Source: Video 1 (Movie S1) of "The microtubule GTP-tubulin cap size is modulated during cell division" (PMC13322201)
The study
The authors film EB1, a protein that binds the GTP-tubulin cap at growing microtubule ends and appears there as moving comets. They measure comet length and microtubule growth rate in mammalian epithelial cells at different cell cycle stages.

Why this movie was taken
It shows examples of the stages compared. Six different LLC-PK1 pig kidney epithelial cells, otherwise untreated, stably express EB1-GFP (captioned magenta; shown on a purple-to-orange-to-yellow scale) and transiently express H2B-mCherry (cyan, chromatin). Top, left to right: interphase, prophase, prometaphase; bottom: metaphase, anaphase, two daughter cells. These are separate cells, not one cell followed over time. Spinning disk confocal, single z-plane, 37°C, about 0.15 s per frame; printed clock 0 to 27.60 s. For the related figure, H2B was taken only once, at the start, so the cyan may be a still image here (unsure). Scale bar 10 µm.

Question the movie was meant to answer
How are EB1 comets and chromatin arranged in cells at each stage, and how do the comets look and move?

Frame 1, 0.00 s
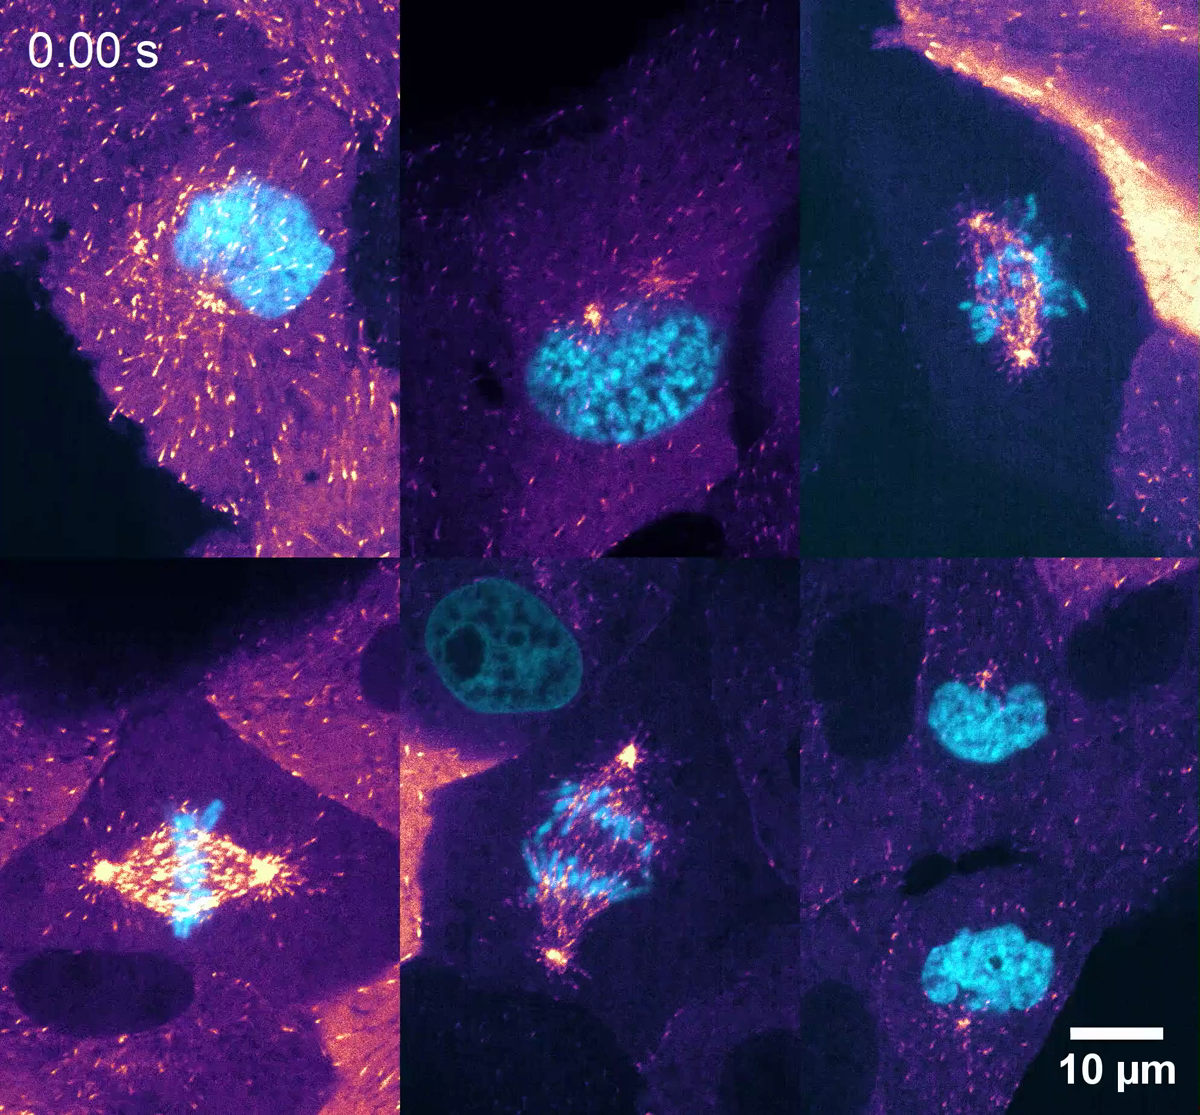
Microtubules grow mainly by adding GTP-tubulin at their plus ends, and hydrolysis in the lattice behind the tip turns that stretch into GDP-tubulin. EB1-GFP binds the short-lived cap, so each comet marks one growing end, and its length reflects growth speed and how quickly EB1 binding sites are lost. The experiment asks whether this cap changes as mitotic kinases and regulators rebuild the array; here six separate cells stand in for the stages.

The interphase cell fills its cytoplasm with elongated comets, and many fan out from a crowded spot at the nuclear edge, probably its centrosome. In prophase, H2B shows mottled, condensing chromatin, and two EB1 foci beside the nucleus are probably the separating centrosomes. The prometaphase cell has a compact bipolar spindle with chromosome arms still projecting from it. By metaphase, chromosomes form a plate across a spindle crowded with growing ends; asters radiate from its poles, dense within about 4 µm, with a few comets 6–9 µm out. The anaphase cell has two separated chromatid sets, with comets at the poles and between the sets. Both daughters have compact nuclei, small EB1 foci on their outer sides and scattered comets again.

The metaphase astral comets are about as long as those in neighbours of the same field, roughly 0.6–0.7 µm. The brighter interphase cell's comets look longer partly because their display is clipped. Growth speed needs later frames.

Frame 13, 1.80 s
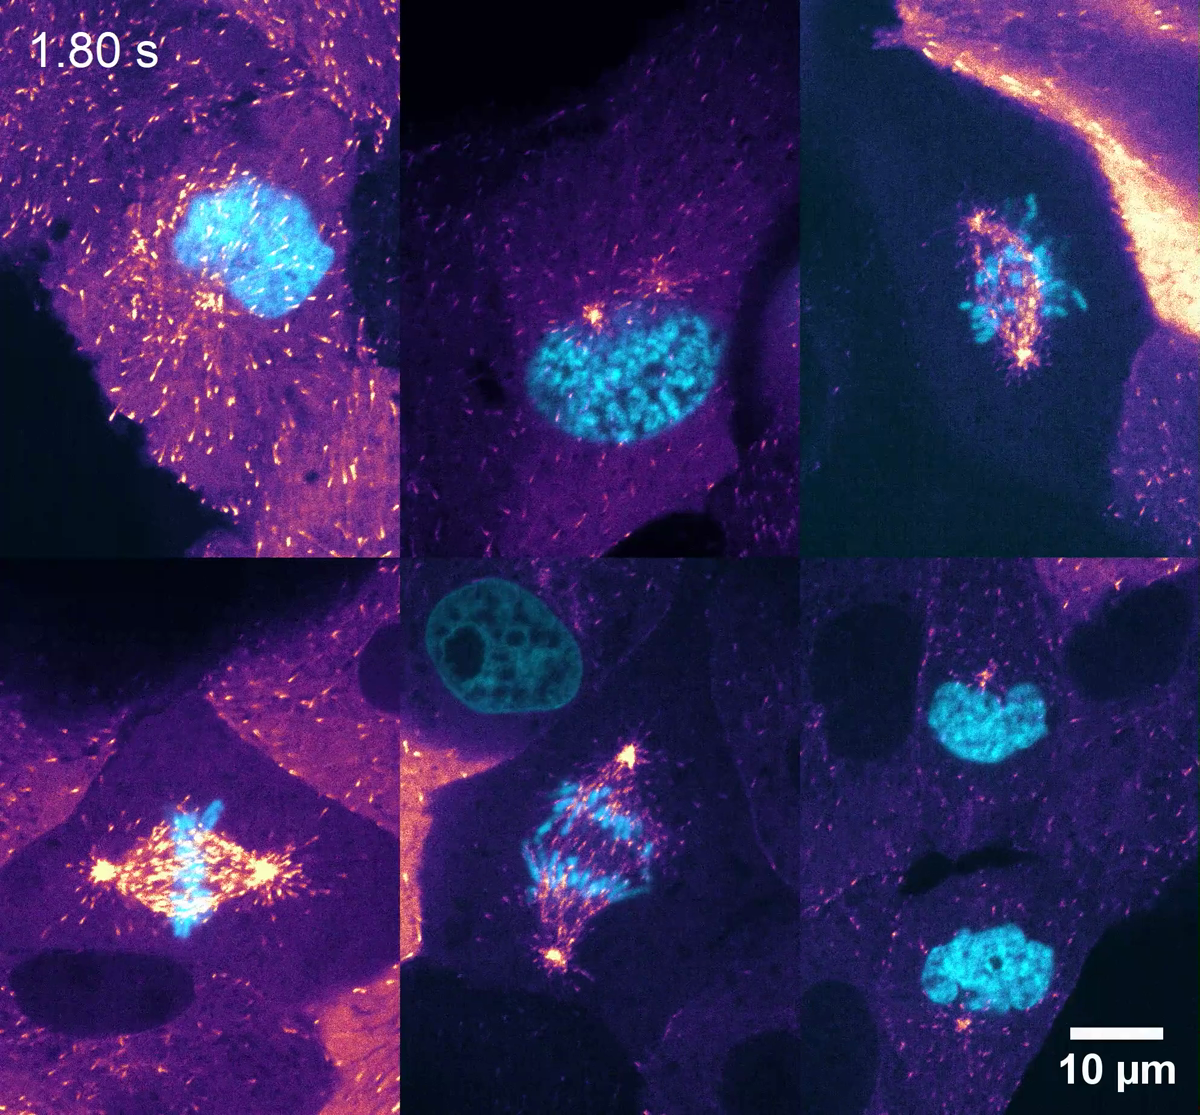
Growing plus ends advance through all six cells while the arrays that hold them stay in place. Individual comets change position within 1.8 s, most clearly in the interphase cytoplasm and in the asters around the metaphase poles, yet the centrosomal foci and spindle outlines persist. In HeLa cells, EB1-GFP on growing ends exchanges with a half-life of about 0.24 s (PMC4791250), so a comet travels because EB1 keeps binding the new cap and leaving the older lattice behind it, not because the protein is carried along.

The persistent bright poles probably reflect continued nucleation, with new ends replacing those that grow away, plus some EB1 held at the centrosome. In other LLC-PK1 cells, interphase microtubules grow at about 0.14–0.19 µm/s (PMC5962052), so an end would gain only about 0.3 µm here, too little to rank the stages by eye.

Chromatin does not move, but even live anaphase chromatids would shift only hundredths of a micrometre, so this cannot tell a still H2B image from a live one.

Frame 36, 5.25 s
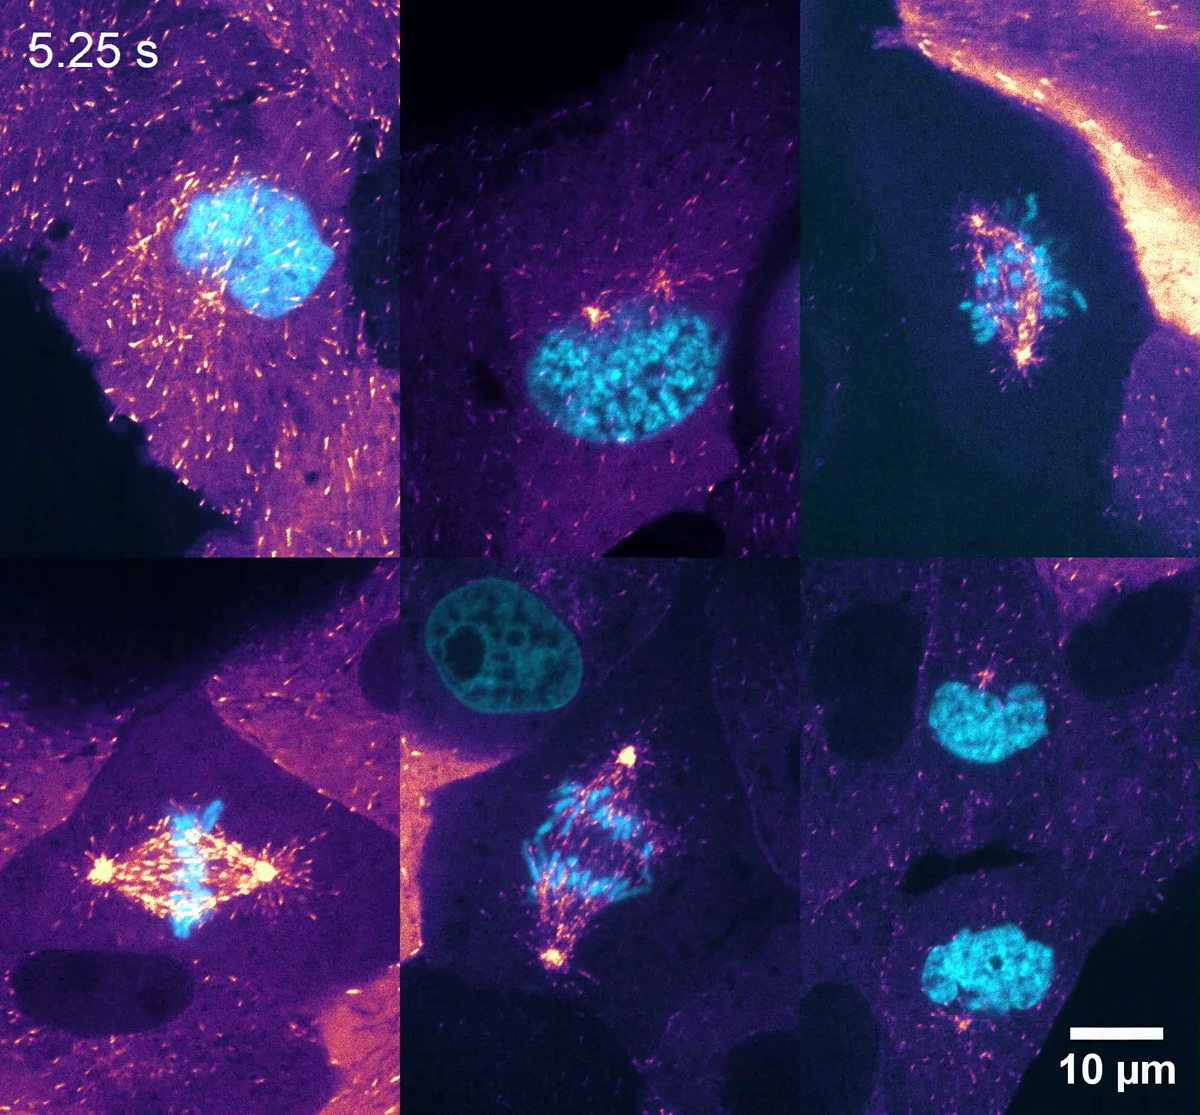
The growing ends have replaced much or all of their caps while each array keeps its shape. At the LLC-PK1 rates quoted earlier, 3.45 s adds roughly 0.5–0.7 µm per end, about one comet length, so EB1 now probably marks mostly new lattice, and the stretch it marked before has lost its binding sites.

The organising centres persist as comets change position around them. Short streaks surround both prophase centrosomes, suggesting two asters already working outside a nucleus that still has a smooth outline. At the metaphase poles, fresh astral comets fan into the cytoplasm, while those inside the spindle lie mainly along its long axis. In anaphase, comets still occupy the space between poles and chromatids, so some microtubules are growing there even though kinetochore fibres are expected to shorten overall.

The interphase and daughter cells keep dispersed comets. Crowding in the spindles still prevents a fair comparison of speed between stages by eye.

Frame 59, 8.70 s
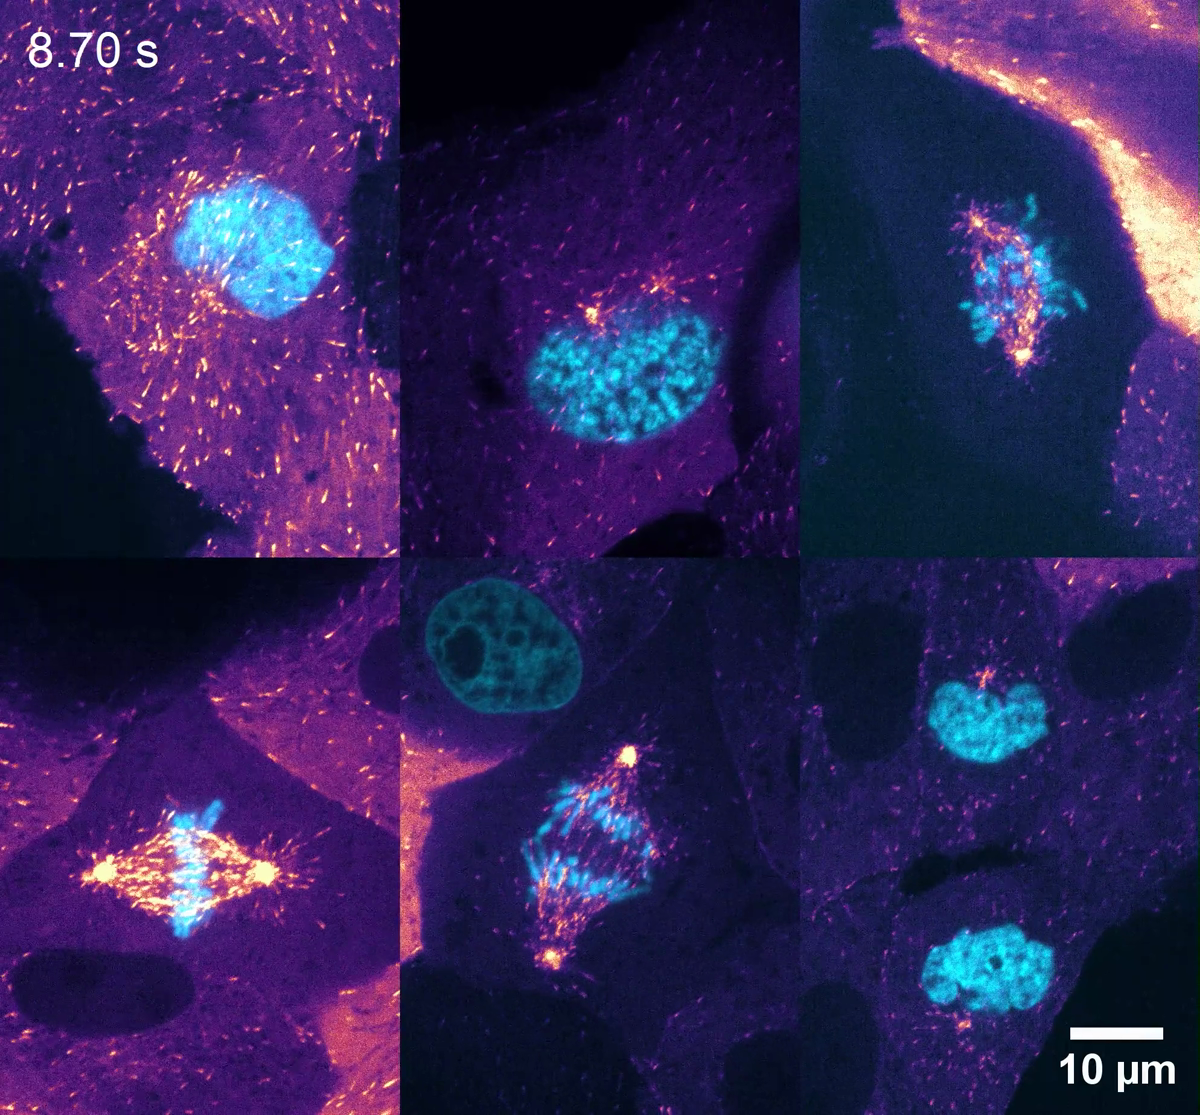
Growing ends keep turning over, and the main contrast between stages is where they grow. In the metaphase cell, comets fan out from both poles; about half lie within roughly 3.5 µm of a pole, but others are 4–7 µm out and a few reach nearly 9 µm, leaving only the outermost cytoplasm nearly empty in this plane. This thinning with distance fits continual nucleation balanced by loss of growing ends. In other LLC-PK1 cells, entry into mitosis raises catastrophe and sharply lowers rescue (PMC5962052); ends leaving the focal plane would also look lost. Prometaphase and anaphase cytoplasm is sparser still, whereas comets reach the interphase cell's edge, suggesting longer-lived growth.

The lower anaphase pole, which live EB1 reports, has moved sideways by about 0.4 µm since the start, yet the chromatids keep exactly the same places, as does the chromatin in every other cell. That makes a still H2B image very likely. The upper pole has barely moved, so this is a sideways swing of one end of the spindle more than a separation of the poles.

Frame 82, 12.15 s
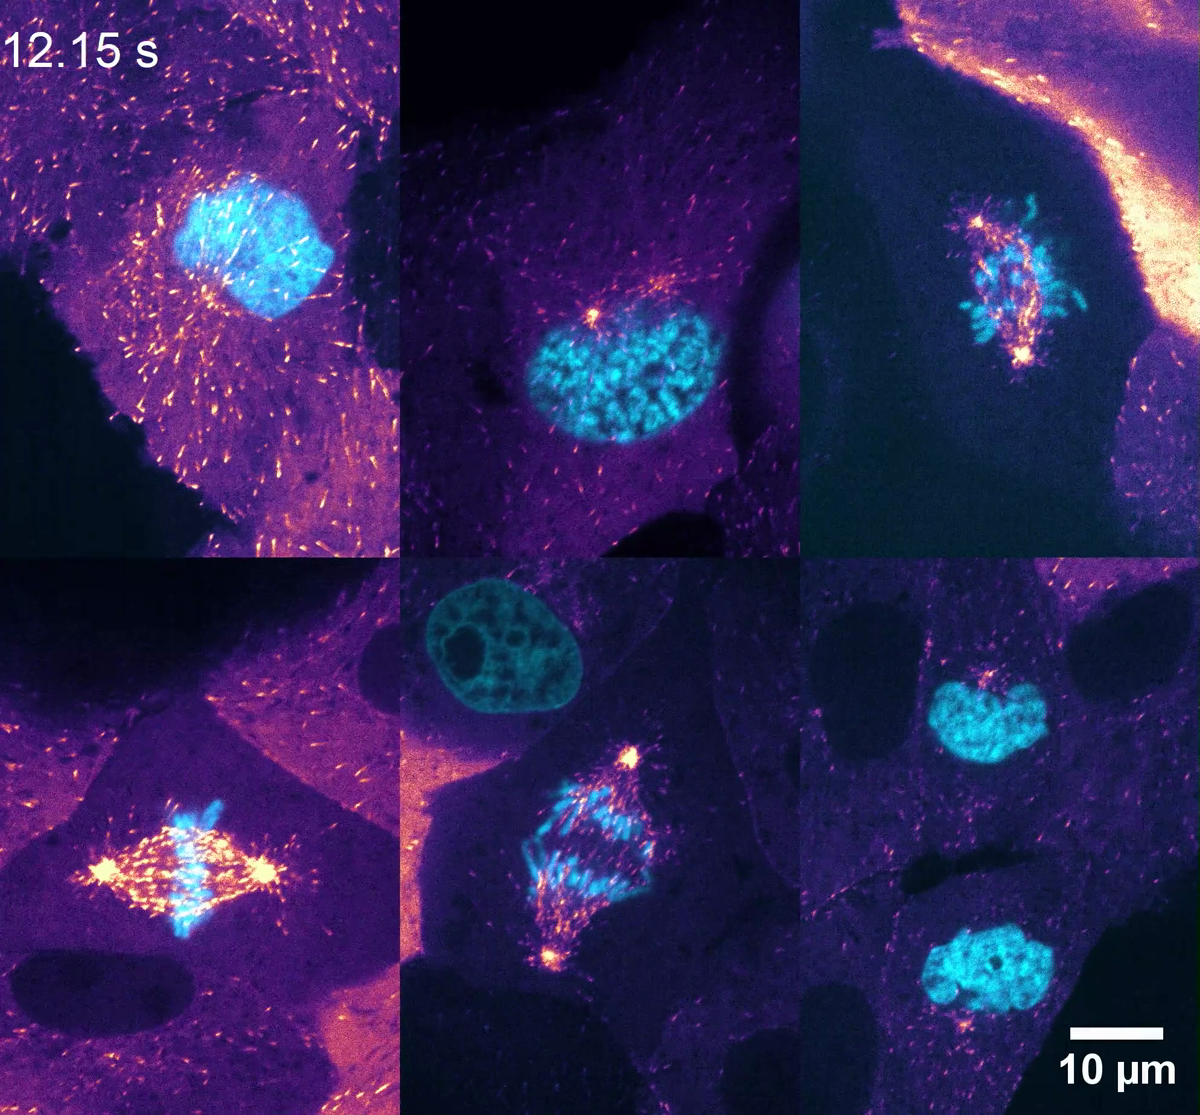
The interphase microtubules are growing mostly outward, and the shape of their comets shows it: between nucleus and cell edge, many have a bright head facing the margin and a fainter tail behind. That polarity fits dense EB1 binding near the tip, fading as GTP hydrolysis and phosphate release mature the older lattice. Comets also cross both the interphase and the prophase nucleus, presumably on microtubules just above or below them. Over the prophase nucleus the EB1 haze between comets is darker than in the cytoplasm, as expected if the envelope still keeps EB1 out.

The prophase centrosomes still hold two asters; the one set slightly away from the nucleus looks looser than at 8.70 s, perhaps from a slight focus change or fluctuating nucleation. In metaphase, astral comets change while a dense inner zone and a few far-reaching ends remain, the farthest now about 10 µm from its pole.

The anaphase spindle is tilting. Its lower pole has now moved about 0.6 µm sideways since the start while the upper pole has shifted little, turning the axis by about 2°. The poles are only about 0.2 µm farther apart.

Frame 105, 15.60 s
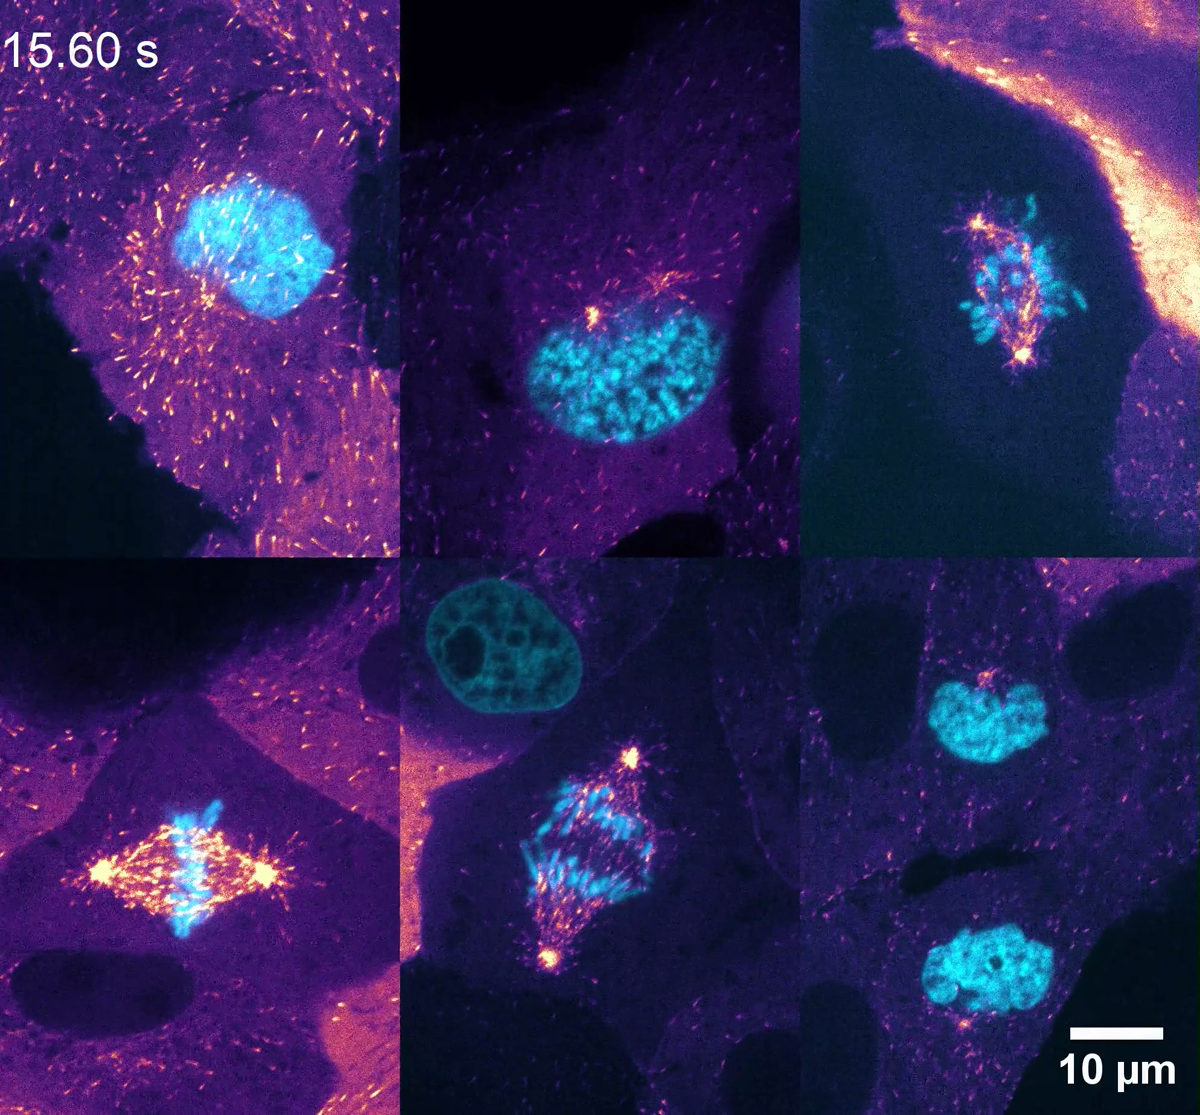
Both ends of mitosis now help explain what limits microtubule reach. In the daughters, whose chromatin lies in compact nuclei, comets are again scattered far from the small EB1 foci, through the cytoplasm between and beside the nuclei. In the metaphase cell, about two thirds of astral ends are within 4 µm of a pole and only a few lie 6–11 µm out, while interphase neighbours in the same field carry comets up to their borders. That fits growth becoming longer-lived as mitotic kinase activity falls, though this is inferred from separate cells, and a thicker mitotic cell could hide some astral ends.

The interphase cell keeps its focus at the nuclear edge with comets radiating from it, probably its centrosome. In prophase, the looser centre remains a star of short streaks, while its partner on the nuclear surface stays a bright, compact focus. The two asters therefore differ in form at the same moment.

In anaphase the tilt continues: the lower pole is about 0.8 µm from its starting place, and the upper pole has begun to move the opposite way by 0.2–0.3 µm. Opposite movements point to rotation of the spindle rather than drift of the whole cell. The poles have parted by about 0.3 µm.

